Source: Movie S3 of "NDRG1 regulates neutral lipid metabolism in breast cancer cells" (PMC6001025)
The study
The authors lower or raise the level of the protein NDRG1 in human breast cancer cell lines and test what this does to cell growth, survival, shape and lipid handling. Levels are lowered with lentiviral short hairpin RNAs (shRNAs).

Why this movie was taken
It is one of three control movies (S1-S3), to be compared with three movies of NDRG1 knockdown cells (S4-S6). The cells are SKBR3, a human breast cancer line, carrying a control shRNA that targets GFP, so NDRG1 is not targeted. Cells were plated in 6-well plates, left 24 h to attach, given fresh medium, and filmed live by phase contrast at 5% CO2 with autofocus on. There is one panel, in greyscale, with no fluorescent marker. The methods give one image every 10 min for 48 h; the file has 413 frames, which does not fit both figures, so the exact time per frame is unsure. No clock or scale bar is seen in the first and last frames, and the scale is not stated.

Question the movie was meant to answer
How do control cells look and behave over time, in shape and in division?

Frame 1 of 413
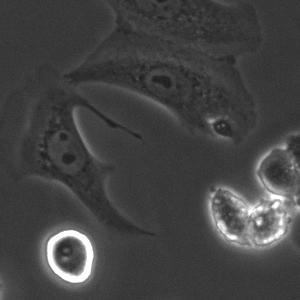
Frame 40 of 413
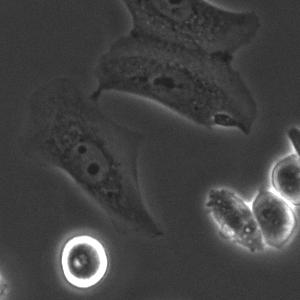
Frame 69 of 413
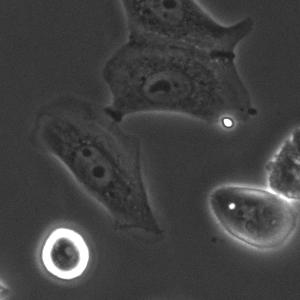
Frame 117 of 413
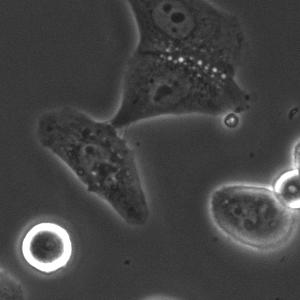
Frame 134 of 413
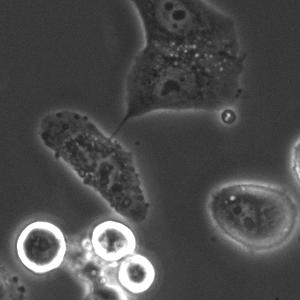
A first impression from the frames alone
Two cells merge into a binucleate cell that later enters one mitosis and yields two respreading cells. Seen: two touching, granular, knobbly cells lose their border at frames 41-43 and become one smooth cell covering about the same area. Two nuclei are visible around 186-193. The nucleoli fade together, the cell rounds as one sphere at 198, and two intact cells emerge by 216. Known: failed cytokinesis or fusion can make tetraploid cells with extra centrosomes, which may still divide in a bipolar way. Inference: the pair could be recent sisters whose bridge regressed late, or unrelated cells that fused. The background does not mention such a route to polyploidy in control cells. It also means a count of cells does not equal a count of divisions.

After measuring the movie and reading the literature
Two touching cells merge, then divide once together
In one control film of breast cancer cells, two touching cells probably became one cell with two nuclei, which about 150 frames later rounded up as a single sphere and appeared to split, through a brief three-lobed stage, into two uneven cells.

No membrane, DNA or centrosome marker exists and the pair's birth was not filmed, so merging is inferred and its cause is untested. This is one event.

Two touching cells at the right of this control movie are separate bodies for the first 40 frames. At frame 41 their border breaks, and by 43 there is one smooth cell, with no repeated or spliced frame. A bright-line measure falls from 27-64 to 11 and stays at 5-21 in the sampled frames to 196.

That loss alone proves little. In 4 of 6 pairs inspected, the border faded although two cells remained. The measure's highest late values (20-21) also match those of this cell's own daughters once their border is visible again, and a faint dark bar stays between the nuclei. The stronger evidence is the later behaviour. Two nuclear areas are visible at 184-195 and fade together, and the whole cell becomes one sphere at 198 with nothing left behind. Of four pairs followed to mitosis, only this one rounded as one. The S1 pair rounded as two spheres and made about four cells. I put real merging at about 80%.

The division is less secure than the first reader wrote. After violent stretching, partly out of frame, three lobes are present at 214-215 and two bodies at 216, with a volume ratio near 1.8. A rounded neighbour at the right edge blebs just before, and the stretched cell reaches its place, so a contribution from it is possible. The summed volume matches the original sphere, which favours two true daughters. Three-way cleavage, large blebs and the neighbour cannot be told apart. Sphere size does not show doubled content.

Late regression of an unfinished sister division is the simpler cause; fusion of unrelated cells is not excluded. No second example was found in the five other movies, but S4 and S5 were only screened coarsely, so no rate can be given.

Searches of the source paper's text and first supplement, and its Figure 3, show no merging, binucleate cells or polyploidy; the tables file was not opened. The biology is known: in fibre-treated cells, daughters merged 4-16 h into cytokinesis, the products divided, and some three-way divisions ended as two cells. Related cases follow heat and DNA bridges. What remains new is one likely example in untreated SKBR3 cells, plus a caution that border loss in phase contrast is often reversible.

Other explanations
1. Overlap or hidden border, two cells throughout (about 14%). FOR: border fading with two cells remaining in 4 of 6 pairs; in S2 one cell rounds alone at about 292-305 and leaves its partner spread. AGAINST: S3 198-208 has no leftover cell and no second sphere.
2. Fusion of unrelated cells (about 20% overall, inside the merging reading). FOR: separate bodies for at least 40 frames (4.6 h or 6.7 h by the two time readings). AGAINST: only the sister-like shape.
3. One cell inside the other, entosis (about 3%). AGAINST: no ring or vacuole, border lost in two frames.
4. Single lobed nucleus (about 10%). FOR: phase contrast only. AGAINST: two separate pale zones with own nucleoli.
5. Focus or splice artefact (about 3%). AGAINST: neighbours sharp, differences smooth.
6. Division: three-way cleavage with two lobes rejoining, bipolar cleavage with large blebs, or a lobe contributed by the blebbing neighbour at the right edge. Summed volume argues against a large contribution by the neighbour; poles not visible; undecided.

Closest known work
PMC4891019 (opened, passages): nearest. In chrysotile-treated RPE-1 and LC-HK2 cells, daughters regressed to one multinucleate cell 4-16 h into cytokinesis, sometimes after the bridge seemed resolved; multinucleate cells later divided, and some three-way divisions ended as two cells after daughters fused. Same: every step proposed here. Differs: fibre treatment, other lines, birth of the sisters filmed. Left as new: only one example in untreated SKBR3 control cells.
PMC6721694 (opened in part): heated MCF-7 and MGC-803; cytokinesis failure or fusion, then bipolar or multipolar division. Differs: heat.
PMC12217976 (opened in part): late furrow regression and binucleation with unresolved DNA bridges or BLM loss. Differs: engineered cause.
PMC5438690 (opened in part): failed separation in spheroids; binucleates also counted in 2D. Differs: mostly 3D.
PMC3534062 (opened in part): 2-25% genome-doubled cells in tumour lines, ascribed to fusion; no live sequence in passages read.
PMC3208627, PMC5355243, PMC7250578 (search abstracts only): mitotic fates of tetraploid or binucleate cells.
One SKBR3-specific search found no SKBR3 report.

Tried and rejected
Border-line index as proof of fusion: it also falls to 5-20 in pairs that are still two cells, uses a fixed centre so drift or overlap affects later S1 values, and rises to 20-21 in the S3 merged cell at 169-184. Sphere size as proof of doubled content: spheres in S1-S3 range from about 47 to 63 px and two others in S3 match. Area before and after: mask joins the neighbour and the crop edge. Repeats: the S1, S6 and S2 left pairs proved to be two cells; the S2 right-hand pair stayed undecided and did not divide.

